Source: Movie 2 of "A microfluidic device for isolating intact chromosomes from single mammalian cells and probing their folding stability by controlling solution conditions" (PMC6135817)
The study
The authors burst single M-phase mouse cells inside a microfluidic device, handle individual released chromosomes, and test how stable their folding is as salt changes, in differentiated and undifferentiated cells.

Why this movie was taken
It documents the handling step for a chromosome from a mouse embryonic fibroblast (MEF) expressing MBD-RFP, which binds methylated DNA. The handle is a 6 µm microsphere carrying anti-RFP antibody, driven by infrared optical tweezers. The device is silicone rubber (PDMS), with trapezoid micropockets (entrance 50 µm wide) opening onto a main channel that has pairs of micropillars with a 3 or 5 µm slit. Single greyscale view: DNA is stained with YO-PRO-1 and microspheres show by autofluorescence; the fluorescence filter is switched to YO-PRO-1 at 8 s, and bright-field light is added to show the PDMS structures. Filmed in real time; no clock or scale bar is visible in the frames supplied.

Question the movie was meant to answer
Can one isolated chromosome be handled with the microsphere and placed at the micropillars, and what happens to its shape meanwhile?

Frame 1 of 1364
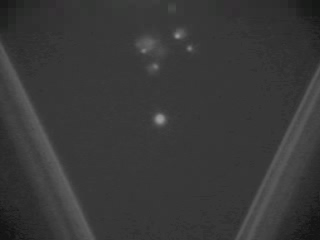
The system is a set of mitotic chromosomes freed from one mouse embryonic fibroblast. In M phase, each chromosome is two sister chromatids, with DNA wound on histones and folded into compact loops by condensins and topoisomerase II; cations screen the DNA's negative charge and help hold that fold. Mouse chromosomes carry their centromere near one end, beside satellite repeats rich in methylated CpG. MBD-RFP binds methylated DNA and should concentrate there, offering the anti-RFP microsphere a natural grip. The experiment asks whether a laser-held bead can carry one chromosome to the micropillars, and whether the chromosome keeps its compact shape under drag and contact.

At this moment no chromosome is visibly attached. The round, evenly bright body alone between the converging pocket walls is probably the microsphere, seen by autofluorescence. Farther into the field lies a loose group of small foci, several with a dimmer haze beside them. These are probably released chromosomes or small clusters, and a point-plus-haze pattern would fit MBD-RFP concentrated at pericentromeric DNA. Since the YO-PRO-1 filter comes in only at 8 s, whole chromosome arms cannot yet be judged, and out-of-focus beads or debris remain possible. One still cannot show whether the bead is trapped.

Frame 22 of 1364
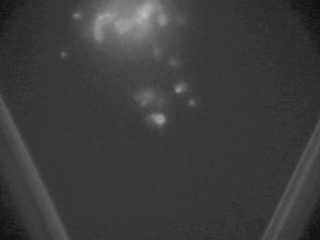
The optical trap is holding the microsphere while the pocket and its contents are brought to it. The bead keeps its place as the walls and the small foci shift together in steps, settling last frame's doubt about trapping. The foci keep their spacing despite this movement, so they are probably stuck to the floor, tethered to one another or resting in nearly still fluid. The nearest presumed chromosome now overlaps the bead, giving it a lopsided outline. This would let anti-RFP antibody meet MBD-RFP on methylated DNA, but the body has not left its place among its neighbours, so overlap without binding remains possible.

The move also reveals a much larger bright mass with thick, curved segments and surrounding haze. It is probably the main chromosome cluster from the burst cell, still entangled, with the small foci as pieces separated from it. In other work, mitotic chromosomes often stay linked by DNA or sticky chromatin after lysis. No chromosome stretching or unfolding is resolved.

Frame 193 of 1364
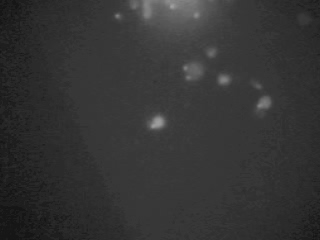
The microsphere now carries a small presumed chromosome or chromatin fragment, which settles the earlier doubt about binding. The lobe stays still on the bead while the stage is still. Once the main cluster and loose bodies begin to slide away, it stays with the trapped bead and swings round it: past one side to the opposite flank, on toward the cluster's side, then back to its first flank, nearly a full circle. Each swing ends pointing the way the surroundings are passing, so fluid drag probably turns either the bead or a flexible attachment. Anti-RFP antibody gripping MBD-RFP on methylated DNA would explain this, though nonspecific sticking could too. The lobe stays short, with no long thread drawn out, so no unfolding is resolved.

Near the end the scene changes within a tenth of a second: the pocket walls fade, the loose bodies differ in number and arrangement, and the lobe's angle jumps by about 50°. Stage movement cannot do this, so it is probably a break in the recording or a large change of focus and lighting, not chromosome refolding. One haze then looks like a round disc with two foci at its rim, which may be a chromatin clump with concentrated MBD-RFP or a second microsphere bearing chromatin.

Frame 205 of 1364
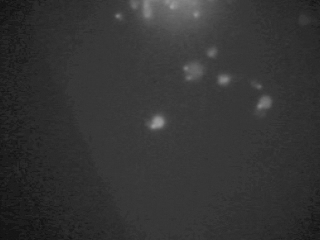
The microsphere and its presumed chromatin cargo are at rest, with no visible change in either. The trapped bead and the loose bodies keep their spacing, so the stage and fluid are nearly still and little drag should be acting on the attachment. The short lobe stays on the same flank of the bead, with a faint haze beyond it. This fits the idea that the earlier swings were driven by drag, but the pause is too brief to test it, since a 6 µm bead turns only slowly by thermal motion.

The lobe neither lengthens nor spreads, so the chromatin probably remains folded, although a thin, weakly stained fibre would be missed. A loose body farther off also pairs a rounded mass with a small bright focus and haze. It may be another bead carrying chromatin, or simply a chromosome clump; its appearance alone cannot decide.

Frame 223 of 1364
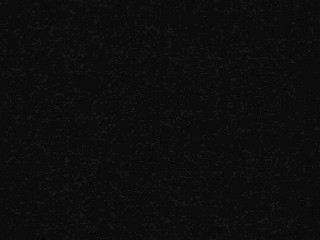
The trapped microsphere and its presumed chromatin cargo stay put until the view goes dark, so nothing shows the chromosome unfolding or being lost. Every body and the background dim together within a few frames, then vanish at once while the bodies keep their spacing. DNA does not disappear from separate objects simultaneously, and bleaching would hardly spare the background, so light to the camera has probably been cut, most likely as the filter changes to YO-PRO-1.

During the dimming, the bead remains a rounded disc while its side lobe and the small loose foci become hard to see. That could fit bead autofluorescence outlasting a fainter chromatin or MBD-RFP signal, but low light alone could hide small objects. With YO-PRO-1 marking DNA, the returning image should test whether the lobe really is a chromosome.

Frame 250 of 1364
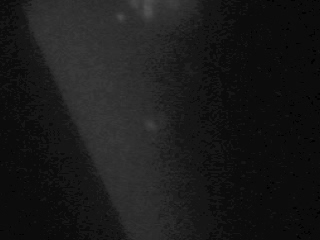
The small body carried by the bead now appears to contain DNA, supporting the idea that the microsphere holds a chromosome or chromatin fragment. With the view restored in what is almost certainly the YO-PRO-1 channel, a compact focus shines near the trapping position, with only a faint haze beside it that could be the bead. YO-PRO-1 brightens strongly when it binds DNA, whereas bead autofluorescence should be weak here, so the focus is probably the former side lobe. It is short and rounded, with no thread trailing from it, so the chromatin looks folded, though a thin fibre could be lost at this low signal.

Near the edge of view, thicker, brighter segments with a separate focus alongside are probably the main chromosome cluster and a loose chromosome. The fluid glows above the dark PDMS, probably from free dye or dye on nucleic acid released at lysis. Illumination fades across the pocket, so missing bodies there do not imply lost DNA.

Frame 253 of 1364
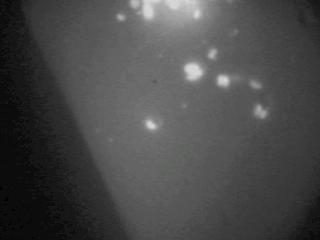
The bead's cargo is now clearly DNA: a short, bright, rod-like body lies against one flank of a much dimmer disc, the microsphere. Scaled to the 6 µm microsphere, the rod is about 7 µm long and 5 µm wide, blur included. That is broad for one tightly condensed mouse chromosome, so blur, some swelling after lysis or a small clump may contribute. It has a smooth outline and no visible trailing thread, so it probably kept its fold while being swung around.

The loose bodies reappear as DNA too, confirming that uneven light, not loss, had hidden them. All brighten together without moving, so the light has opened fully rather than dye suddenly entering chromatin. The small rods and notched bodies may be single chromosomes or pairs. The largest body is probably a clump: it is the earlier disc with foci at its rim, and its strong YO-PRO-1 signal makes it chromatin rather than mainly a second bead. Two others lie beside a barely visible rounded outline, favouring a second bead carrying chromatin there. Faint haze beside another could be loosened chromatin or out-of-focus DNA. The main cluster remains dense and separate from the trapped cargo.

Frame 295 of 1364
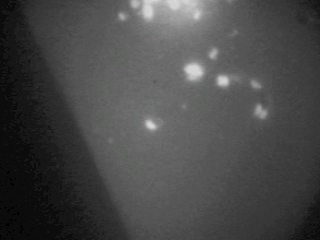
The bead-held chromosome, or small chromatin clump, keeps its compact fold through a pause of roughly a second and a half. The rod stays against the same flank of the microsphere, with no lengthening and no visible thread, and the bead's faint outline is still beside it. With the stage and fluid nearly still, little drag pulls on the attachment, so this shows the cargo is stable at rest rather than testing its strength.

The largest chromatin clump holds its place, but two small bodies, one beside it and one beside the main cluster, each shift by roughly half a micrometre. Thermal rocking around a loose contact probably explains this, though small focus changes could look similar. That would suggest some bodies are tethered rather than firmly stuck. None visibly swells or spreads under YO-PRO-1 and the excitation light, although dye binding between base pairs can loosen chromatin, so any such effect is too small or too slow to see here.

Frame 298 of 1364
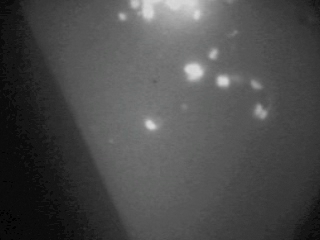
The bead-held chromosome, or small chromatin clump, has not visibly changed its fold over this roughly tenth of a second. The rod looks slightly blunter and the bead's outline merges into haze, but the fluid across the whole pocket brightens at the same moment by about five per cent. The loose chromatin bodies become no sharper or softer, so a small rise in light explains the broader glow better than chromatin swelling or a focus shift.

A faint body beyond the loose chromosomes looks like a thin, curved strand, possibly a chromatin fragment or loosened fibre. An arc lies beside the notched body, which fits the rim of a second bead carrying chromatin. All keep their places, so the fluid remains nearly still and the attachment is still untested under load.

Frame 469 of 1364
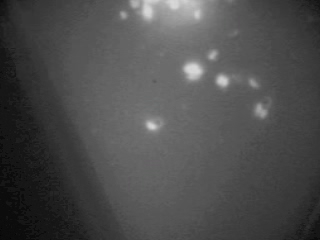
The bead-held chromosome, or small chromatin clump, stays folded and attached through about six more seconds in near-still fluid. Its bright body remains short, with no visible thread. Only at the end does it lie flatter beneath one side of the bead, suggesting a small turn of bead and cargo together, though the lighting change then could exaggerate this.

The microsphere's rim now shows as a ring beside the DNA, and extra structure appears along the PDMS wall, probably because bright-field light is being added. A similar ring beside the notched chromatin strengthens the case for a second bead carrying DNA.

The faint strand near the loose chromosomes rocks between tilted and nearly level while keeping its place. Thermal motion of a small, tethered chromatin piece would explain this. A small loose rod also drifts about 1 µm toward its neighbour and turns slightly, so it is not firmly stuck. The largest clump moves less, as greater drag or firmer contacts would predict.

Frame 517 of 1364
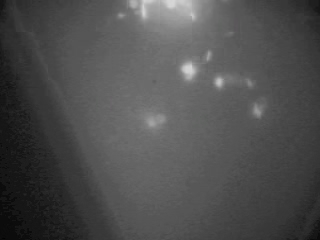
The microsphere and its DNA cargo are probably being moved to a different height and then carried off, ending the long rest. For most of a second the bright rod sits sharply against the bead. Then both abruptly blur and dim, while the loose chromatin keeps its focus and position. Only the trapped pair has therefore left the shared focal plane, most likely lifted clear of the floor, although the blur cannot show whether it went up or down.

By the end, the pocket wall and loose bodies shift together while the bead almost keeps its place, so stage transport is starting and drag is again loading the attachment. The cargo now appears as two soft lobes, probably chromatin and bead side by side. Bleaching should have dimmed the neighbours too, and unfolding would hardly blur the bead. No thread is drawn out, but defocus means the chromosome's fold cannot be judged now. The smeared, narrowed outlines of the loose bodies are probably compression during motion, not DNA compaction.

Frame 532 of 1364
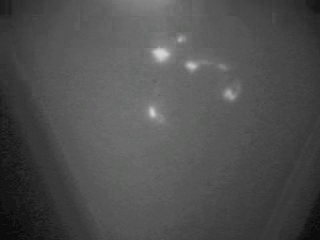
The microsphere is carrying its DNA cargo away from the main chromosome cluster, and the cargo stays attached and short. The loose bodies first slide sideways past the trapped bead, pause, then move toward the cluster's side as the cluster leaves view. The bead is therefore heading toward the narrowing end of the pocket, probably its entrance.

During the second move the rod swings around the bead to trail on the side facing the cluster. Drag on a turning bead or flexible attachment explains this, as in the earlier swings. The rod is sharp again, with no thread, so the chromosome or small clump has probably kept its fold under this brief load. This quick return to focus weakens my frame 517 reading of a sustained lift; a brief height excursion fits better.

The haze between two loose DNA bodies looks like a continuous arc only while the stage is moving; during the pause it is a patch of haze again. A chromatin fibre bowed by flow is possible, but a short, faint piece of chromatin smeared by motion and compression would look the same, so no link between the bodies is established.

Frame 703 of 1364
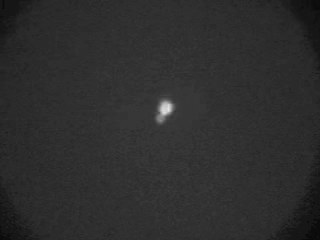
The microsphere has carried its DNA cargo out through the pocket entrance into the main channel, and the attachment has survived. The dim disc stays at the trap while the bright DNA trails toward the pocket, then swings aside by about 60° once in the channel and largely back, again as drag would predict. The fluid glow stops near the entrance, so dye and released nucleic acid are probably retained in the sheltered pocket.

The DNA's outline changes as it goes. It blurs and broadens while the bead sharpens before and just after the entrance, becomes a narrow rod again in the channel, then ends broader and rounder, split by a darker line, with no long thread drawn out. Because the rod shape returns, turning and focus explain the broadening better than lasting loosening. The split view may show two chromatids or two joined chromosomes. Against the 50 µm entrance, the glow finally spans about 9 by 7 µm, so a single blurred or swollen chromosome and a small clump both remain plausible.

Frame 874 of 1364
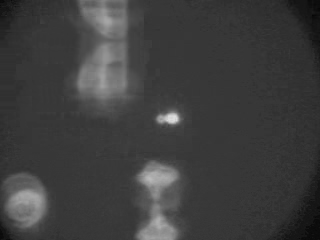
The microsphere has brought its DNA cargo along the main channel to the micropillars, and the attachment has survived several more seconds of transport. The DNA swings to the side and trails steadily there on the long run. When the pillars then slide past along the slit pair's own axis, it swings more than 50° toward that direction, and it returns when the sideways run resumes, each time as drag would predict. It begins to swing back as soon as a move ends, so a springy attachment or fluid still settling may also help. No thread is drawn out, so the grip and most of the chromatin's fold appear to withstand this load.

As it turns, the DNA first looks like a narrow rod pointing away from the bead, then becomes rounder again. One compact body turning about its attachment explains this best, though slight elastic stretching is possible. A lasting loosening is therefore unlikely, but a single chromosome still cannot be told from a small clump.

The pair lies between pillar structures without visible contact. At 6 µm, the bead is wider than either slit size, so a pillar pair could probably block it while thinner chromatin passes.

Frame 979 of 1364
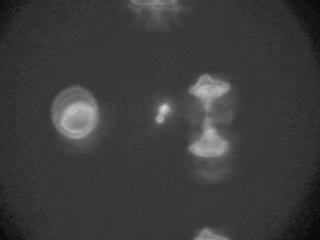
The microsphere has brought its DNA cargo level with what is probably the slit of a micropillar pair and parked it about five bead widths away, with the attachment intact. The pillars pass in alternating steps, sideways and then along the pair's own axis, and the DNA swings back and forth between about 20° and 70° to trail each step. After the last stop it turns back by about 10° and then holds for over a second, again tying the swings to flow, with perhaps a little elastic return.

The DNA narrows during some moves and is blunter at rest, with no thread drawn out and a nearly constant distance from the bead. One compact body turning explains this best, though slight elastic stretching remains possible.

At the very end the pillars start toward the bead, and the DNA begins to swing and dims briefly as the pillars blur. Since both change as motion starts, motion blur or image compression is the likely cause, though a height change is possible; unfolding would not alter the pillars.

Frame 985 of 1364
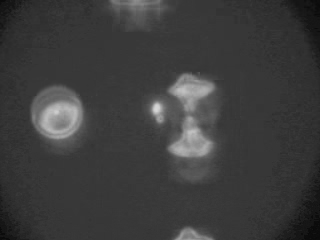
The microsphere has been carried closer to the slit, and its DNA cargo follows without visibly stretching. The pillars jump toward the trapped bead at nearly 80 µm/s, then stop, cutting the gap from about five bead widths to a little over three. During the jump the DNA swings about 40° around the bead, from leaning toward the slit to trailing away from it, then nearly holds that angle. Drag explains both the direction and the speed, so the attachment probably acts as a flexible hinge, or the bead turns freely in the trap.

The distance between the bead and DNA centres hardly changes. A move at this speed should pull this cargo with only several piconewtons. Mitotic chromosomes from mouse fibroblasts have a stiffness near 370 Pa (PMC7528058), which for a chromosome a couple of micrometres thick implies hundreds of piconewtons to double its length. A preserved fold is therefore expected if the chromatin has not been loosened by its solution.

The DNA regains its brightness when the move ends, so the dip as it began was an effect of motion or focus rather than unfolding.

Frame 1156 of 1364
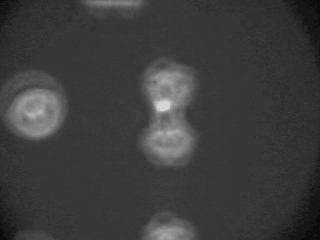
The microsphere has delivered its DNA cargo to the slit, where the DNA now probably rests at the mouth or against the pillar. The pillars first stay almost still, then close on the bead slowly. Meanwhile the DNA relaxes from trailing away from the slit to standing nearly at right angles to the approach, tipped only about 10° toward the slit. Most of this happens within half a second of the stage stopping, before the slow approach. Loss of drag, followed by elastic return, residual flow or bead rotation, probably explains it. The bead-to-DNA distance hardly changes and no thread appears, so its rounder, broader look probably reflects turning and focus.

The DNA and bead overlap the pillar tips, then fade to haze while the pillars stay sharp: the pair has changed height, by trap movement or deflection. Refocusing then blurs the pillars and recovers the DNA as a compact block, wider along the direction through the slit. Contact may have flattened or reoriented it. The bead is no longer clear, so continued attachment and actual threading are unproven.

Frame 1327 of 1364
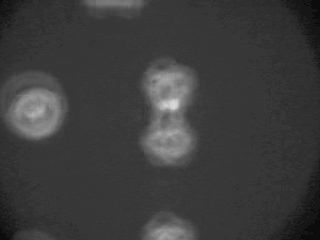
The DNA cargo has moved into or across the slit mouth and settled there, still compact. The pillars stay still and the DNA rests unchanged for almost a second. It then hops about 3 µm along the direction through the slit within roughly a third of a second, and holds its new place for the remaining four seconds. Its leading end advances slightly more than its trailing end, so its footprint lengthens by only about an eighth, and a solid block becomes a brighter leading lobe joined to a dimmer trailing one.

A sudden hop after a rest suggests the DNA slipped past a contact, driven by weak flow or trap movement, and then met another stop. Turning that reveals two joined chromosomes, or two parts of one, could explain the lobes, but under bright-field light the trailing lobe could also be the bead or scatter from a pillar. No thread appears; modest stretching around a contact is possible. A brief late softening comes with altered pillar outlines and largely reverses, so it is focus or image compression rather than unfolding.

The DNA has reached the pillars, but it overlaps one pillar's tip and the bead cannot be picked out, so secure anchoring and passage through the slit remain unproven.

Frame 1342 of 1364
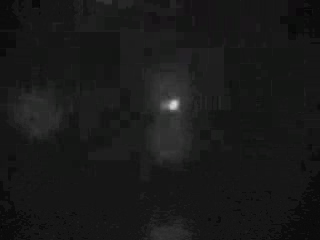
The DNA cargo holds its place at the slit and stays compact while the bright-field light is apparently being turned down. Over roughly a third of a second, the pillars and fluid fade together while the DNA keeps shining. That is expected if the DNA emits its own YO-PRO-1 fluorescence and the PDMS outlines depend on added light.

With that light reduced, most of the signal comes from one small, rounded focus, joined to a much dimmer lobe on its trailing side. The focus is probably the condensed chromosome or small clump. The dim lobe may be the microsphere, whose signal in this channel was faint earlier, which weakens my frame 1327 reading of two joined chromosomes. More thinly packed or out-of-focus chromatin remains possible, because the lobe is too indistinct to show a bead rim.

The smaller bright footprint reflects the lost light rather than fresh compaction. No thread appears, and with no visible movement, anchoring remains untested.

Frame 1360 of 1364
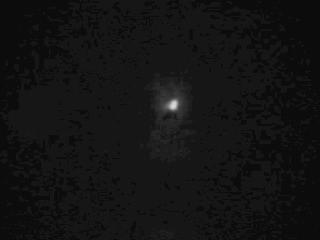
The DNA cargo ends the movie as it arrived, a compact body holding its place at the slit for a further half second or so. The remaining bright-field light fades away and takes the pillar outlines with it, but the DNA stays about as bright, so almost all of its signal is YO-PRO-1 fluorescence. It now appears as a smooth, slightly elongated oval lying oblique to the slit, with no visible thread. That fits a folded chromosome or small clump.

The dim trailing lobe shrinks to a faint haze as the light goes. This further weakens my frame 1327 idea of two joined chromosomes, since a DNA-rich partner should have kept shining. The lobe was more likely partly light scattered by the bead or pillar, though weak bead fluorescence or out-of-focus chromatin could remain.

The movie therefore shows that the DNA can be delivered to the micropillars without visible unfolding. With no load applied here, it does not show that the DNA is a single chromosome, anchored or threaded through the slit.

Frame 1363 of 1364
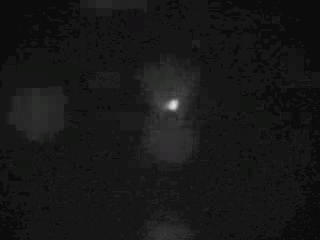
The DNA cargo does not visibly change in this last tenth of a second: it stays at the same place by the slit, compact and bright under YO-PRO-1, with the faint haze still on its trailing side and no thread drawn out. Its slightly more angular edge comes with blocky compression across the whole view, so it is not evidence of refolding.

Broad, dim patches appear on both sides of the DNA and farther off. They are far too large and sudden to be chromatin spreading from the cargo, and the DNA loses no obvious brightness. They may be faint light from the pillars or nearby PDMS, exaggerated by compression, so they say nothing about the chromosome's fold.

The conclusion stands: the chromosome, or small clump, reached the micropillars without visible unfolding, but the movie ends before any pull tests whether it is anchored there.

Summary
Mitotic chromosomes stay compact because condensins and other proteins fold chromatin into loops while cations screen DNA's charge. Here chromatin from a burst MEF was handled through an optically trapped microsphere, whose anti-RFP antibody probably gripped MBD-RFP on methylated DNA. Times assume about 30 frames per second, consistent with the stated 8 s filter switch; an abrupt change of scene near 6 s (frames 181–184) may be a break in the recording.

By about 4 s (frame 118) the bead carried a small lobe, which then swung nearly full circle around it as the stage moved (22–193). YO-PRO-1 showed at about 8.4 s (frame 253) that this lobe contained DNA, about 7 by 5 µm including blur. The cargo rested until about 17 s, then left the main chromosome cluster and the other loose bodies behind. It passed through the pocket entrance at about 21 s and was among the micropillars by 29 s, turning with drag. It neared the slit at 33 s, overlapped the pillar tips from about 36 s, hopped about 3 µm along the slit direction near 39.5 s, and stayed there until the movie ended at about 45 s. No long thread was drawn from it.

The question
The movie answers partly. Handling is clear: the microsphere carried one DNA body away from its neighbours (frames 253–532), through the entrance (703) and to the micropillars (874–985). Delivery to the slit is supported by frames 1156–1363.

The body's outline changed from rod to rounder block to oval, and its footprint lengthened by only about an eighth during the hop (1156–1327). Turning, focus and bright-field changes explain this best, so no unfolding was resolved, though slight stretching or thin fibres could be missed, above all against the glowing pocket fluid. The movie does not prove that the body is a single chromosome, that antibody made the bond, or that the DNA was threaded or anchored, because no pull follows.

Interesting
First, the cargo swings around the bead at a nearly constant distance of about 6–8 µm and partly swings back when a move stops (frames 193, 532, 874–1156). This suggests a small, hinge-like grip, perhaps slightly springy. MBD-RFP concentrated at satellite DNA near the centromere, where a similar reporter gathers in interphase nuclei (PMC4050349), could provide it, but bead rotation or settling fluid would look similar. Confidence is moderate for pivoting and low for the site or elasticity. Imaging MBD-RFP with a telomere or satellite probe, beside beads lacking antibody, would test this.

Second, the compact fold is informative because unfolding can be seen in this kind of recording. In the same paper's Movie 3, an ES-cell chromosome dragged without salt trails as a faint thread several bead widths long; in Movie 4, with salt, one stays a short rod. The MEF cargo behaves like the latter. Confidence is high for the contrast in shape and low for its cause, since cell type, solution and drag may all differ. Dragging MEF and ES chromosomes at one speed in each salt would test this.

Third, the main mass stayed clustered while separated bodies lay nearby, so chromosomes may differ in adhesion. A small strand rocks in place (298–469), hinting at tethers, but the arc between two loose bodies appears mainly while the stage moves (517–532) and may be smear. Confidence is moderate for clustering and low for tethers or the cause. Pulling one body, then adding DNase or protease, would test the links. Varying salt or removing Ki-67, a chromosome-coating protein important for chromosome individualisation (PMC8786303), and counting released bodies would test adhesion.

